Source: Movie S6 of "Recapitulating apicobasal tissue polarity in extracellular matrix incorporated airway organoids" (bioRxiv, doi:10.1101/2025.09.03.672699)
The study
The authors build airway organoids from human bronchial epithelial cells mixed with microparticles of decellularized human lung airway matrix. The apical, cilia-bearing surface is meant to face outward. They test cell composition, ciliary function and tolerance of freezing.

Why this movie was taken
The text cites Movies S4-6 for a motility assay comparing control organoids with organoids given 1 mM EHNA, a dynein ATPase inhibitor that impairs ciliary beating, using matrix from three donors. No caption is available, so this movie's treatment and donor are unsure. Mature organoids (day 21-28) lie in medium in a flat-bottom well, without hydrogel. Single-panel brightfield; the dark round bodies are organoids. No fluorescent marker is used. Coloured lines are software-drawn tracks of individual organoids' positions, one colour per track. The printed clock runs from 00:01 to 05:00 (min:s), about 1 s per frame; the stated acquisition rate is 5 frames per second. The scale bar's length is not printed (500 µm in similar figure panels).

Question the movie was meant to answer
Does each organoid change position over five minutes, and if so, along what path and how far?

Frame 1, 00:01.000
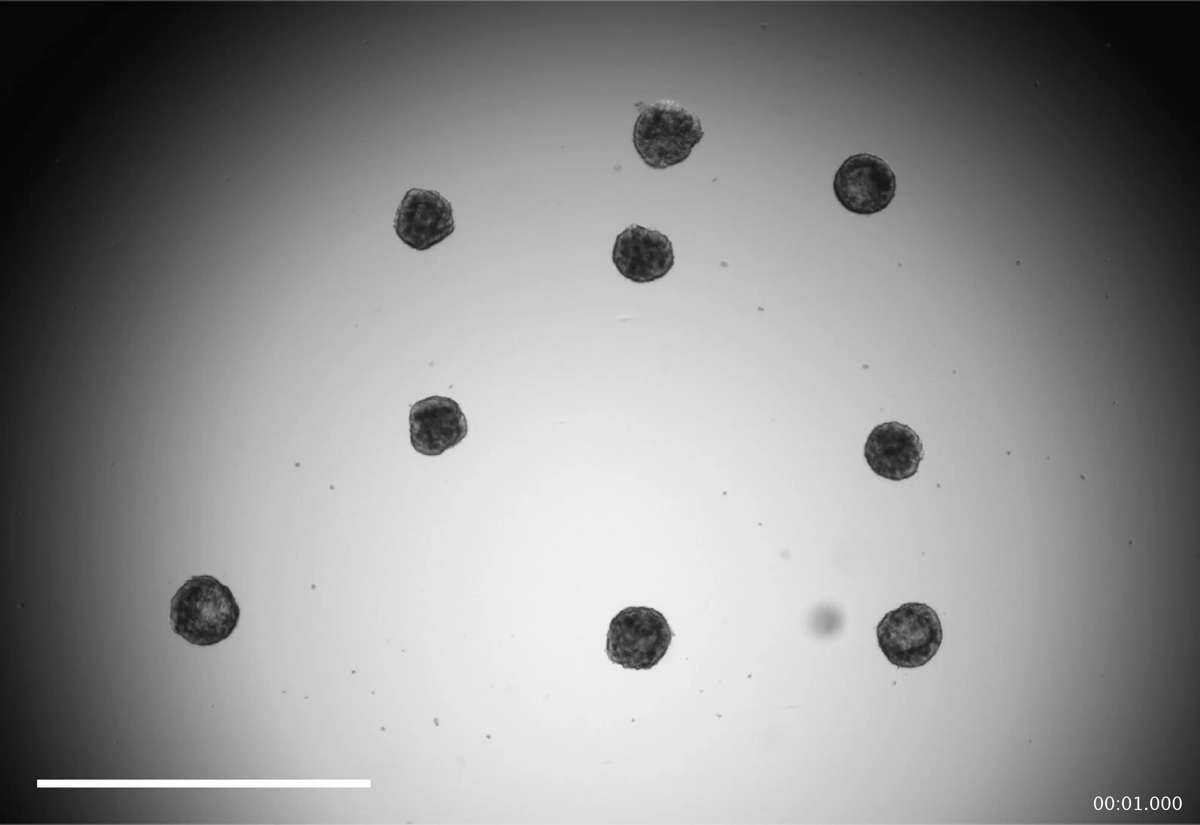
Nine airway organoids lie apart from one another in medium, each a ball of human bronchial epithelium grown with particles of decellularized airway matrix. In the intended arrangement, basal cell surfaces contact the matrix inside and multiciliated cells point their cilia outward. Axonemal dyneins hydrolyse ATP to slide neighbouring microtubule doublets, which bends each cilium. In the airway this beating moves mucus, but on a free ball it pushes medium past the surface, and the reaction force can move the whole organoid. Net travel requires many cilia whose forces do not cancel; uneven coverage or alignment would instead favour spinning or curved paths, and adhesion to the well could hold an organoid still. EHNA should weaken the drive by inhibiting dynein, though whether it is present here is unknown.

At the start, the organoids are compact and nearly round, about 95 µm across if the bar is 500 µm. Several have a paler rim around a mottled, light-absorbing interior, consistent with an epithelial shell around denser cells and matrix, though brightfield cannot separate these. The uppermost organoid has a ragged edge, perhaps shedding cells. Individual cilia are not resolved, and one frame cannot reveal beating, so displacement will be the readout, with loose particles helping to expose drift in the medium.

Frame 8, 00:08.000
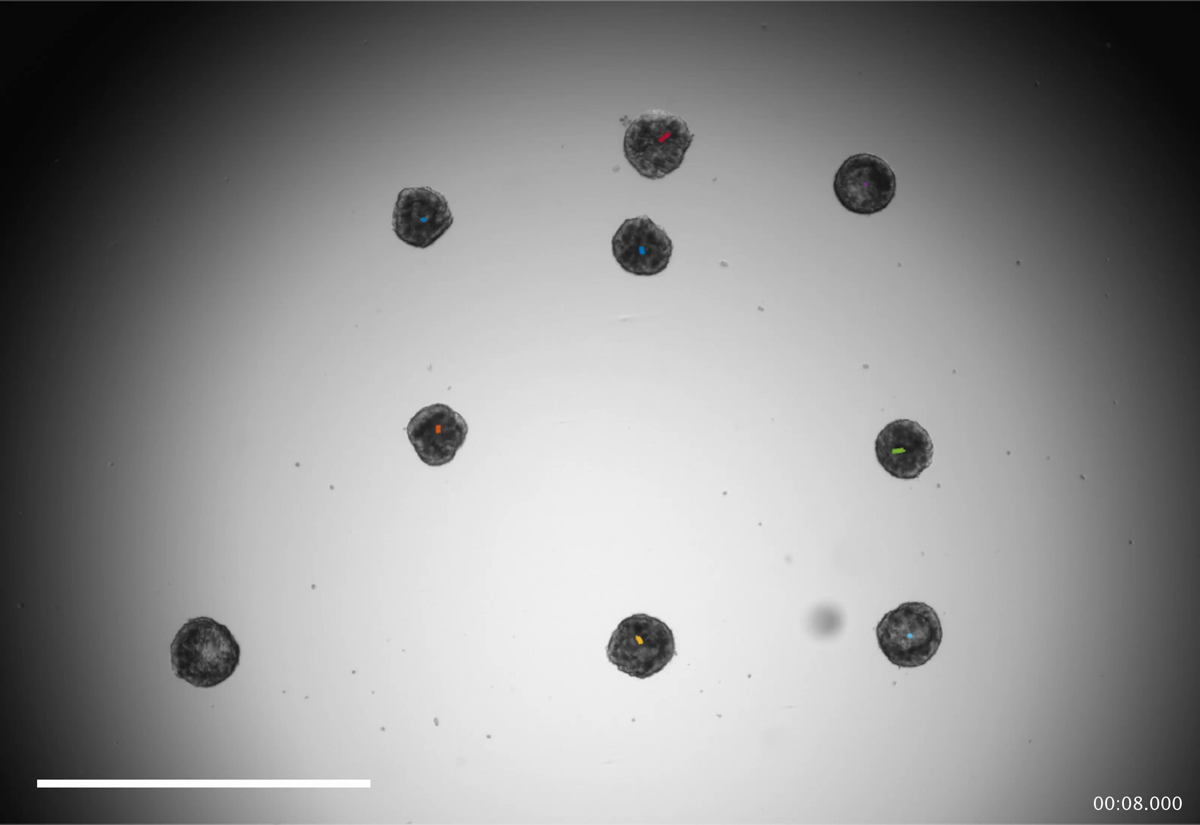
The organoids are already swimming or rolling, each on its own course, which suggests that working cilia push harder on one side of each ball than the other. The lower-left organoid is fastest, travelling steadily toward the bottom of the field by about 60 µm in seven seconds, roughly 9 µm/s if the bar is 500 µm; it has no drawn track yet. The ragged organoid covers about 23 µm, and four others about 13–15 µm in differing directions, while the upper-left one barely shifts and the two at upper and lower right stay nearly in place.

These diverging paths, past mostly stationary specks, argue against bulk drift, although specks stuck to the well would not report flow. The left-middle organoid's outline and mottling also reorient, so part of its ciliary force probably produces torque. Uneven ciliation, poorly aligned beating or adhesion could explain the slow organoids. This motion argues against complete dynein block, but partial inhibition remains possible.

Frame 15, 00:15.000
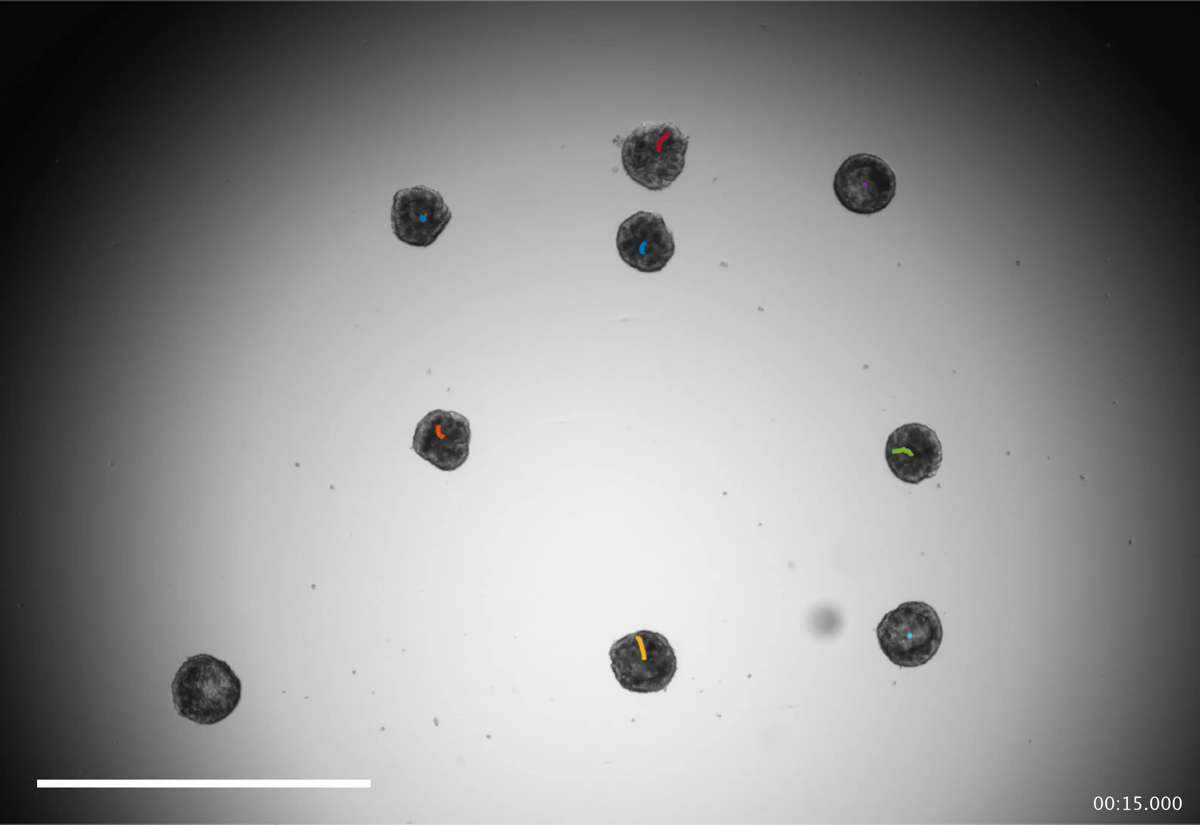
The organoids keep their individual drives, and in several the path now bends as the body turns. The left-middle organoid travels about 10 µm while its angular outline rotates counterclockwise, and its heading swings the same way. The ragged organoid does likewise, with its loose fragment carried around the left flank. This fits a patch of cilia fixed in the epithelium: as off-centre beating turns the ball, the thrust turns with it.

The lower-left organoid holds a nearly straight course at about 8 µm/s. Its mottling keeps a similar arrangement, suggesting gliding rather than rolling, so its ciliary forces are probably better balanced around the direction of travel. The lower-middle organoid speeds up to about 23 µm in seven seconds, whereas the ragged one slows to about 16 µm. As the ragged organoid descends and its neighbour creeps upward, their gap narrows by roughly 20 µm. Attraction is unnecessary to explain this. The upper-right and lower-right organoids stay put.

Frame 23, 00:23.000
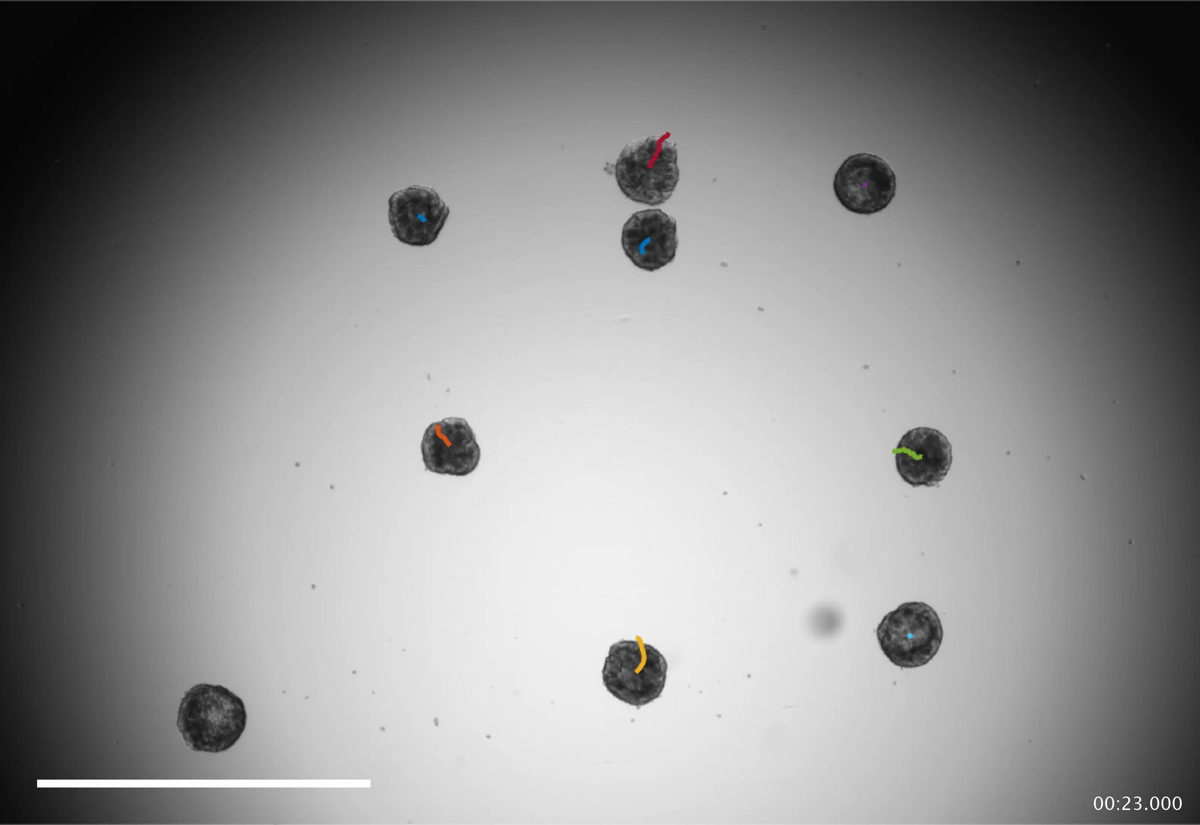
The organoids keep swimming, but their thrust is not constant. The lower-left organoid covers about 31 µm in the first four seconds and only about 13 µm in the next four, slowing from roughly 8 to 3 µm/s, and as it slows it starts to spin: its mottling turns about 18° counterclockwise in these eight seconds, against about 12° in the previous fourteen. Its cilia have therefore probably not stopped; a small tilt of the ciliated surface may have exchanged thrust along the floor for torque, though local drag could also slow it.

The lower-middle organoid curves away from its first heading over about 19 µm while its body turns about 34° the same way, as expected if its propulsive patch turns with the body. The left-middle organoid, still rotating counterclockwise, and the right-middle one, rotating clockwise, each advance about 15 µm.

The ragged organoid descends about 25 µm, its loose fragment swinging further around the left flank, and comes within about 10 µm of its neighbour, which drifts only slightly while spinning clockwise. At this spacing, their ciliary flows could interact, but no deflection is evident yet. The upper-right and lower-right organoids remain parked.

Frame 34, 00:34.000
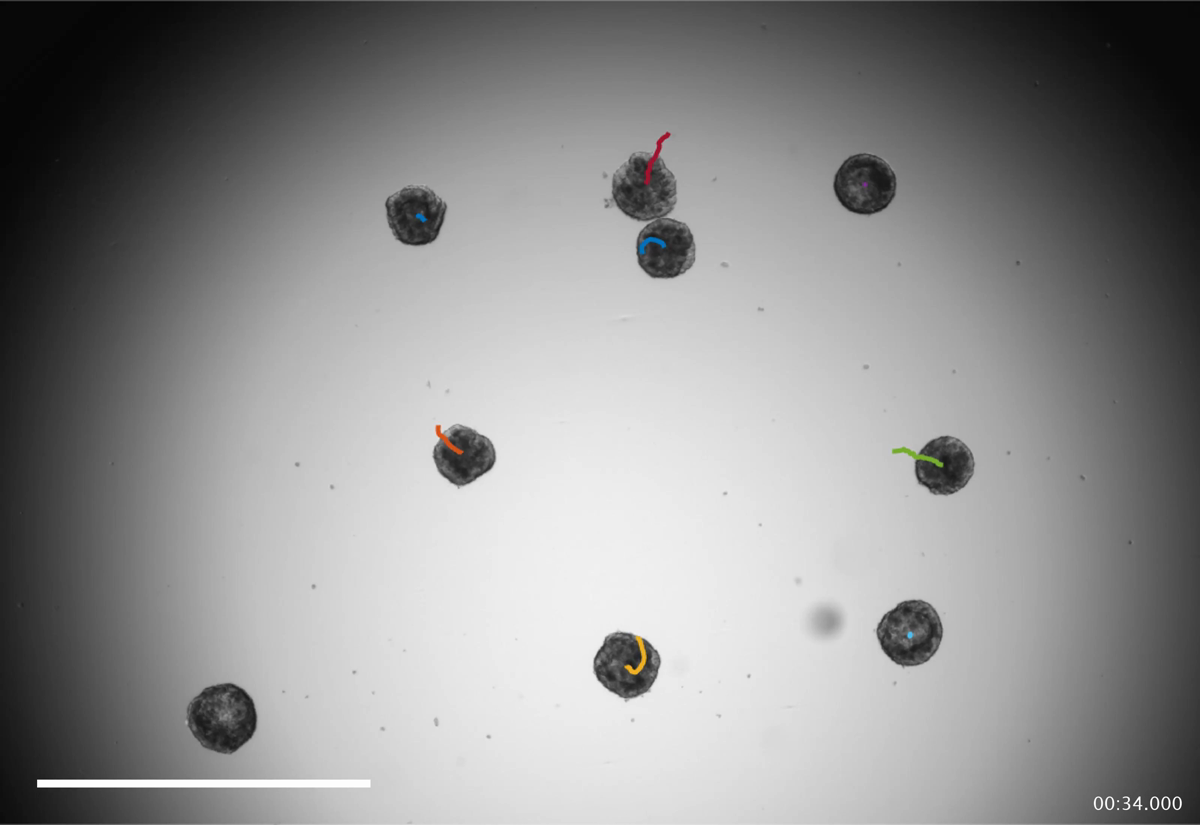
The ragged organoid closes on its neighbour until their surfaces nearly touch, and the neighbour, which had been creeping toward it, veers sideways and then retreats, covering about 27 µm in 11 seconds. The neighbour was already spinning clockwise, so its own thrust was turning that way; but its heading swings much further than its body, and its spin stops at about 00:28, as the surfaces meet. Contact or squeezed medium therefore probably pushes it as well. The ragged one, still turning counterclockwise, keeps descending at about 2.3 µm/s.

The lower-left organoid, formerly heading toward the bottom of the field, now creeps sideways at about 1.5 µm/s while its body spins about 46° counterclockwise. Its heading swings the same way, so thrust fixed in a turning ciliated surface is probably re-aiming it; its cilia still work, but yield mostly torque.

The lower-middle organoid hooks back on itself, although its in-plane turning has nearly stopped, so it may also be tilting or rolling. The right-middle organoid speeds up to about 3 µm/s on a fairly straight course.

The upper-left organoid turns only about 8° while its centre hardly moves. The upper-right organoid stays parked.

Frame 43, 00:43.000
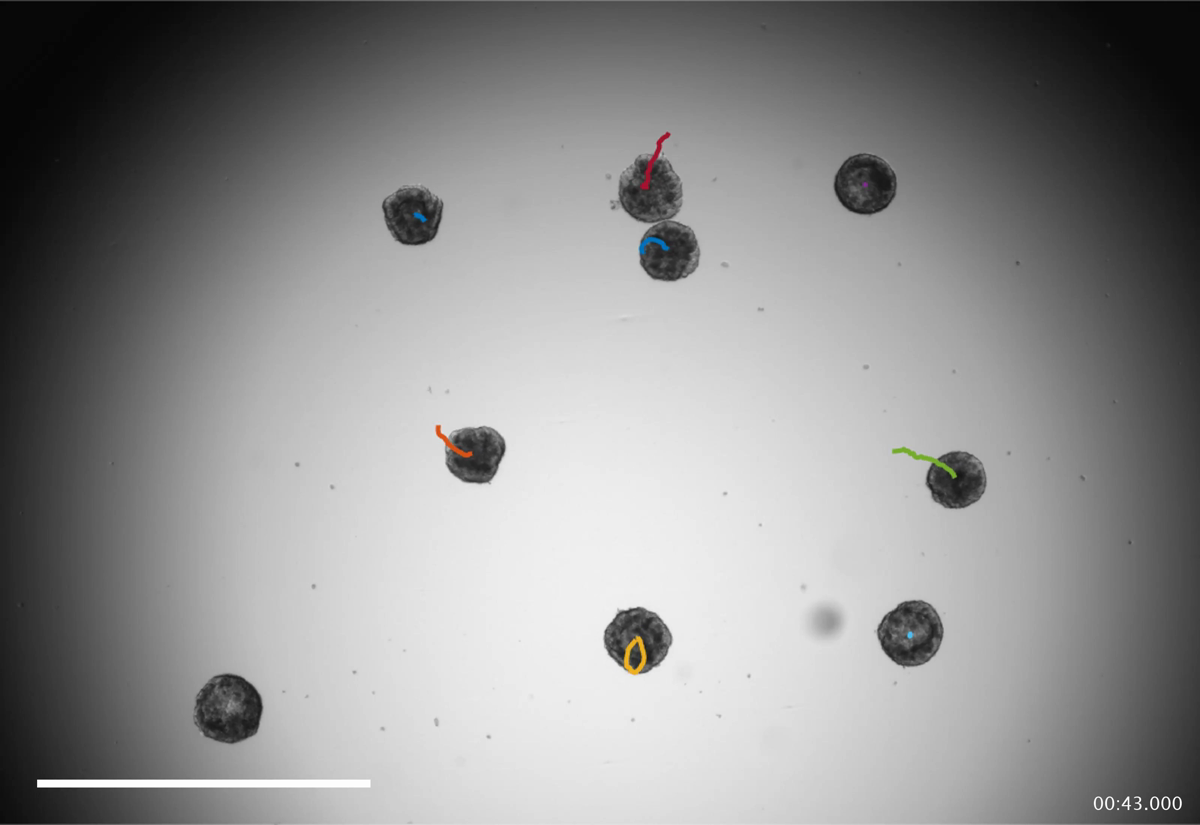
The lower-middle organoid completes a closed loop: it climbs about 40 µm in nine seconds, near 4.5 µm/s, and returns to where its track began. Turning in the plane does not explain the second half of this loop, because its outline has stopped rotating while its heading swings far round. Its mottling changes instead, so the ball is probably tilting or rolling out of the plane and re-aiming its ciliated surface. For this organoid, path length is a fairer readout of ciliary work than distance from the start.

The lower-left organoid has now turned back from its original heading, at about 2 µm/s, as its body spins a further 40° or so counterclockwise; heading and body turn together, which favours body-fixed thrust. The left-middle one still rotates counterclockwise as it advances about 18 µm, and the right-middle one keeps near 3 µm/s while bending downward.

The ragged organoid's descent stalls against its neighbour, and both nearly stop spinning, although alone they had turned in opposite directions. Contact, perhaps with adhesion or mucus between them, has probably coupled the two; in the last seconds both begin to shift sideways and turn together. The upper-right and lower-right organoids stay parked, so ciliary drive or its balance still varies widely within one well.

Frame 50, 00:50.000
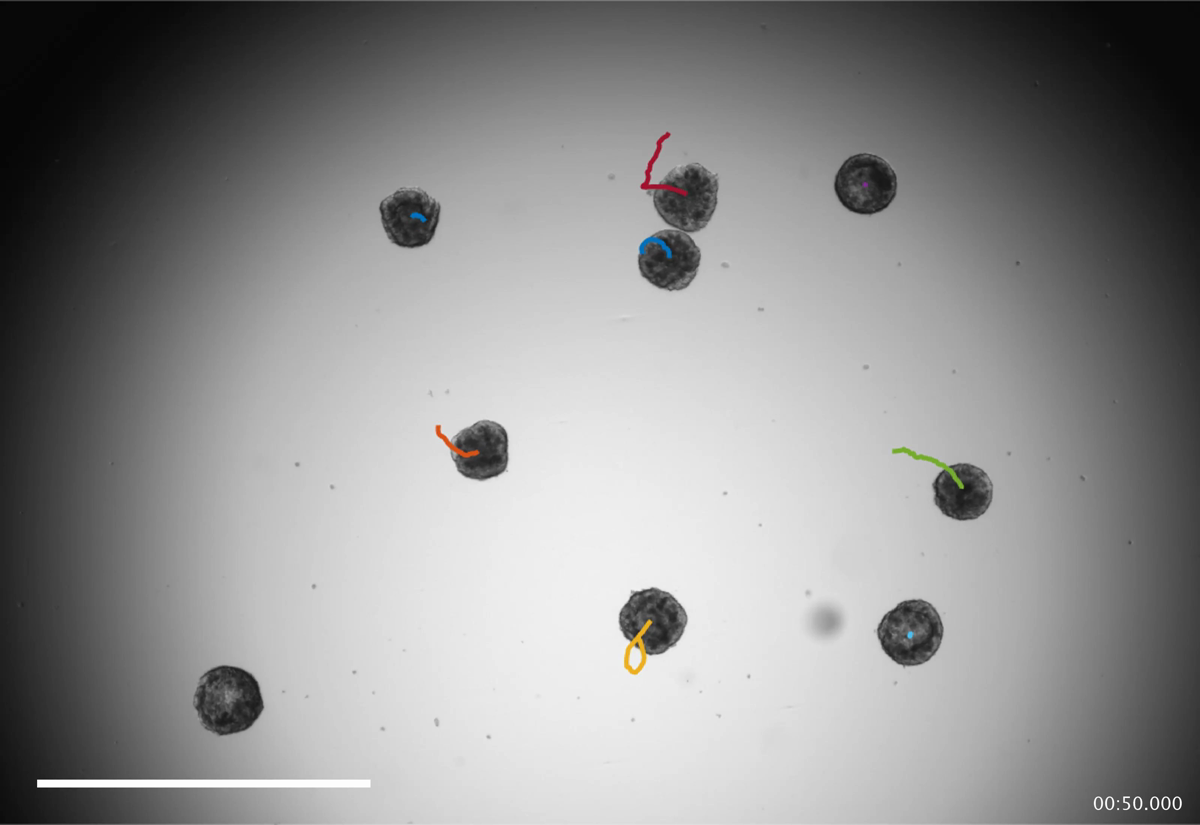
The ragged organoid and its neighbour break the stall by turning as one body. The ragged one travels about 55 µm sideways in seven seconds, near 8 µm/s, from one side of the neighbour's upper surface to the other. Both bodies rotate clockwise by about 30–37°, matching the roughly 32° swing of the line joining them, so the contact neither slides nor rolls. The ragged organoid had been turning counterclockwise when alone, so its spin has been reversed by the coupling. Adhesion between the two epithelia, through mucus, tangled cilia or cell contacts, now looks likely. The neighbour shifts about 13 µm as part of this shared turn, which needs no separate push.

The lower-middle organoid leaves its closed loop, moving about 36 µm onward at 5 µm/s with almost no rotation of its body, so its thrust now holds one direction. The left-middle organoid still rotates counterclockwise, its path bending upward, while the right-middle one holds near 3 µm/s, its body turning clockwise as its path bends that way. The upper-right and lower-right organoids stay parked.

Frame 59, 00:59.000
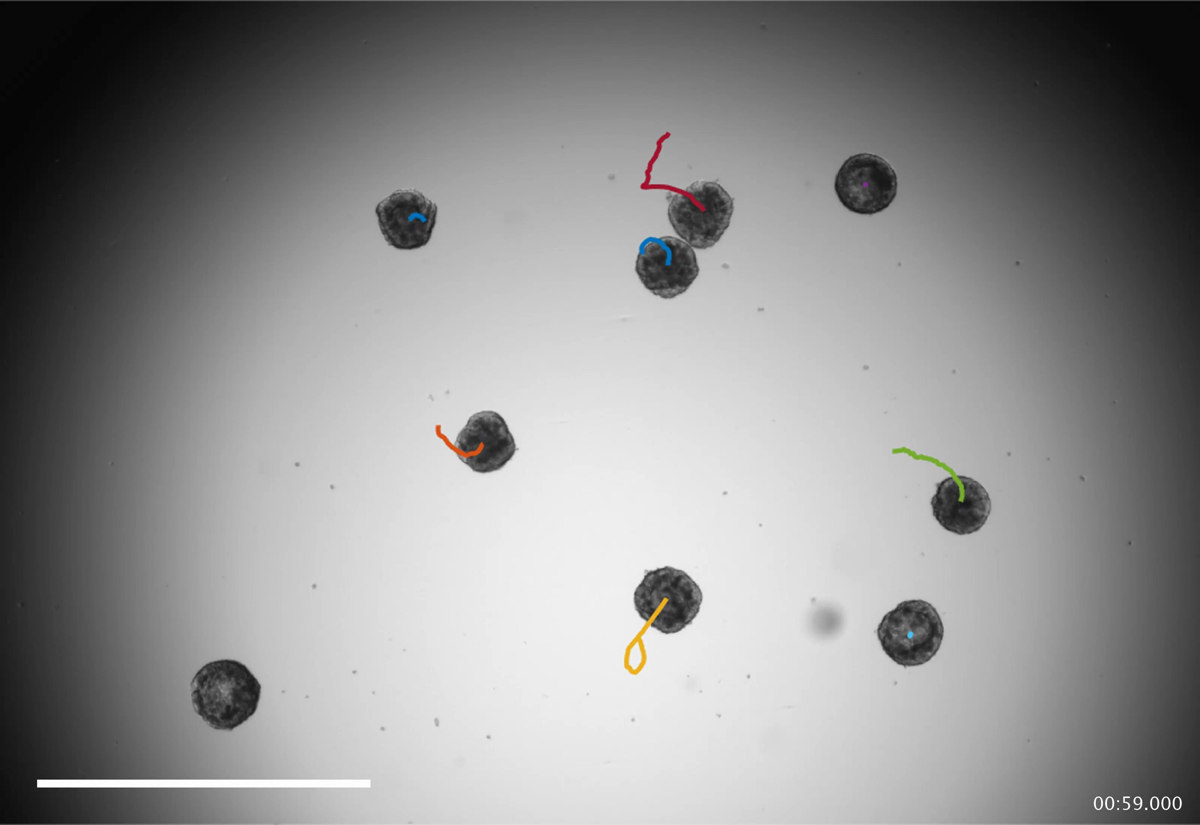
The ragged organoid and its neighbour keep turning clockwise as a locked doublet, now at about 2° per second, less than half the recent rate. The ragged one is carried about 35 µm, near 4 µm/s, and the line between centres swings roughly 17°, with both bodies turning about as much. The same faces stay opposed, so the epithelia are probably held together rather than slipping. The neighbour moves about 10 µm the other way, as expected on the short arm of a turning pair, so it need not be pushed aside.

The lower-middle organoid holds a nearly straight course at about 4.5 µm/s with no measurable body rotation. Its ciliary thrust has probably become better aligned with its centre, so it yields travel instead of torque.

The left-middle organoid's path still curves with its counterclockwise rotation, now more steeply upward. The right-middle one slows to about 2 µm/s. The lower-left one slows to about 1 µm/s but still spins counterclockwise at nearly 3° per second, so its cilia remain active. The upper-right and lower-right organoids remain parked.

